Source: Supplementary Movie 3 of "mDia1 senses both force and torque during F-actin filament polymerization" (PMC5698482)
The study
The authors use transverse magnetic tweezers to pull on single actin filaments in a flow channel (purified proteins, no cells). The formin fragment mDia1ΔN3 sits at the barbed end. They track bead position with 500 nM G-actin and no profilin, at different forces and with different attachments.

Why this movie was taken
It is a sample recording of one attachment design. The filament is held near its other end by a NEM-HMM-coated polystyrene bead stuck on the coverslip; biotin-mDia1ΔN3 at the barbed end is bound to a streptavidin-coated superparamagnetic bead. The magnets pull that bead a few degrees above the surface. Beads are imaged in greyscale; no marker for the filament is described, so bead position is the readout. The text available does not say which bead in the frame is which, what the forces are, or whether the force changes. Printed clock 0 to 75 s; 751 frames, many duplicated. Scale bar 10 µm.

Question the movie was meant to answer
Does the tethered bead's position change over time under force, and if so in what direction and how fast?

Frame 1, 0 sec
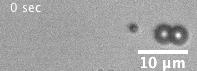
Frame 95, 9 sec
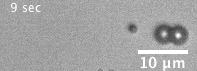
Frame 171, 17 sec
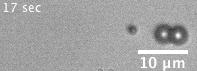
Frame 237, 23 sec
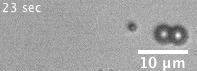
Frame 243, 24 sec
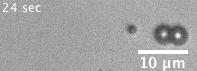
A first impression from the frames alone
Filament lengthens slowly for the whole record under load, with no fast phase and no twist-driven retreat. Seen: centre-to-centre spacing along the pull rises from about 6.24 to 7.05 µm, roughly 11 nm/s, with no sustained retreat and no fast run before release. Known: about 4 subunits/s is what direct addition at 500 nM actin should give at an mDia1 end. A helix-tracking formin adding 0.8 µm would need about 11 relative turns. Published actin torsional rigidities (order 1e-26 to 1e-25 N m2) imply that a 7 µm filament fixed in rotation at both ends would reach stalling torque within about a turn or a few turns. Inference: either twist escapes (biotin-streptavidin swivel, whole-bead rotation, FH2 slipping on the helix, NEM-HMM letting actin roll), or part of the creep is anchor slip. A pull of pN size should favour addition, yet the rate is only ordinary. Force acceleration and torque braking may therefore partly cancel.

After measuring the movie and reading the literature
Slow actin growth on a twist-restrained tether
In one recording, a bead held by an actin filament moves away from its anchor at about 11 nm per second for 73 seconds, unevenly but with no lasting retreat, before it lets go; the paper already plots this slow movement and explains it as growth slowed because the formin cannot turn freely.

What was not tested comes first. No movie shows this attachment without actin, with a capped end or with a rotation marker, and there is only one biotin tether (1 of 1). The movement below is seen; its cause is not tested here.

The movement is real. The small bead moves away from the fixed pair throughout the tethered record, at 11.25 nm/s after drift correction, for 834 nm. A second tracking method gives 11.33 nm/s. The pair drifts only 0.6 nm/s and bead contrast does not change. There is no lasting retreat and no run at the speeds of the fast class. The creep is uneven: 17.0 nm/s before 15 s, 11.2 after 16 s, with near-plateaus of several seconds. At about 73.6 s the bead leaves at about 52 µm/s.

The other two movies, both with the GST attachment, show fast phases (0 of 2 creep throughout): 178 then 445 nm/s, and 15 then 233 nm/s. Movie 2's slow start, at 0.8 pN, warns that a slow rate alone does not reveal restricted rotation.

The source paper contains the finding. Supplementary Fig. 7, captioned as corresponding to this movie, prints 11 nm/s at 2 pN and 12 nm/s at 3 pN. The first reader did not know that force was raised. Fig. 4 puts biotin-mDia1 tethers in the slow class, and a swivelling DNA linker restores fast growth. The authors infer that attachment through both FH1 arms prevents relative rotation, so growth continues nearly tenfold slower and loses force sensitivity. The first reader's opposition of force and torque is close to this; a partial cancellation is not separately shown.

Slip is not excluded. The authors say so, and the washout control was not shown for this attachment. A similar slow class without NEM-HMM argues against slip as the main cause.

Growth of 830 nm by a helix-tracking formin needs about 11 relative turns. With assumed rigidities and 2.5-3 pN, I estimate stall after 0.3-6.7 turns. If this is growth, twist escapes somewhere. That is arithmetic, and nothing in the frame reports rotation. Plateaus could mean bursts of release, but fast subunit exchange gives a similar spread (p = 0.27).

Other mismatches: my trace ends near 310 subunits against about 350 in Supplementary Fig. 7, no force step is visible, and sideways fluctuation suggests falling rather than rising force.

Verdict: a confirmed observation, already plotted and explained in the source.

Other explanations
1. Slip of the filament through NEM-HMM, or anchor creep. For: never tested for this tether; the authors cannot completely exclude it. Against: a similar slow class appears with a glass-held formin and no NEM-HMM, and the anchor beads drift only 0.6 nm/s. The washout control left 3 nm/s, but in a GST example with phalloidin added, so it does not settle this case. About 15% as the main cause.

2. Free rotation at low force. For: movie 2 creeps at 14.6 nm/s at 0.8 pN, and late sideways fluctuation gives only 1.3-2.2 pN. Against: the paper states 2 then 3 pN, where fast tethers average roughly 26-70 subunits/s; release at about 52 µm/s against about 22 µm/s in movie 2 at 2 pN argues against weak final force. About 5%.

3. Force acceleration and torque braking partly cancel (first reader). Near the authors' view, but one tether cannot separate it from simple loss of force sensitivity. Read by eye, the slow class in the Fig. 4 inset rises from about 3 to 8 subunits/s over 0.5-10 pN, so some force effect may remain. About 20%, counted within the main explanation.

4. Tracking, drift or focus artefact. Two trackers agree, pair steady, contrast constant. Under 1%.

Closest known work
Nearest, opened: PMC5698482 (the source): same movie, rate, force steps and explanation. Left as new: only my turn count and stall estimate, which are arithmetic on assumed rigidities, not an observation.
PMC5969902 (opened by search terms): mDia1/mDia2 dissociation under tension, cites this paper; the matched passages do not discuss twist.
PMC9816646 (opened by search terms): open and closed mDia1 FH2 states at the barbed end; structural, no torsional tether.
PMC6056239 (abstract only): simulations in which FH2 flattens terminal helical twist and slows elongation; no imposed torque.
Named in the source, not opened: Kubota 2017, optical traps without profilin, about 11 subunits/s at about 4 pN, called similar to the slow class. Mizuno 2011, formin rotation along the filament (title). Memory leads not found in searches 24-26: Shemesh 2005 on the rotation paradox, Suzuki 2020 on geometrical constraints.

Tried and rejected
Drift of the fixed pair: too small. Focus change: contrast constant. Tracker bias: a second tracker agrees.
A visible force step near 15.6 s, as in Supplementary Fig. 7: not found. The largest 1.5 s steps are at 8.2 and 64.4 s, about 70 nm, and the slope falls, not rises, after 15 s (17.0 to 11.2 nm/s).
Force from sideways fluctuations: 1.3-4.7 pN, falling late in the record. The anchor point is unknown, so this is a rough check; it does not confirm 2 then 3 pN.
Plateaus as proof of torque release: rejected, because fast subunit exchange gives a similar spread.
Point-for-point match to Supplementary Fig. 7: not found by eye; the plot was not digitised. Calibration or a different clock zero could be the reason.

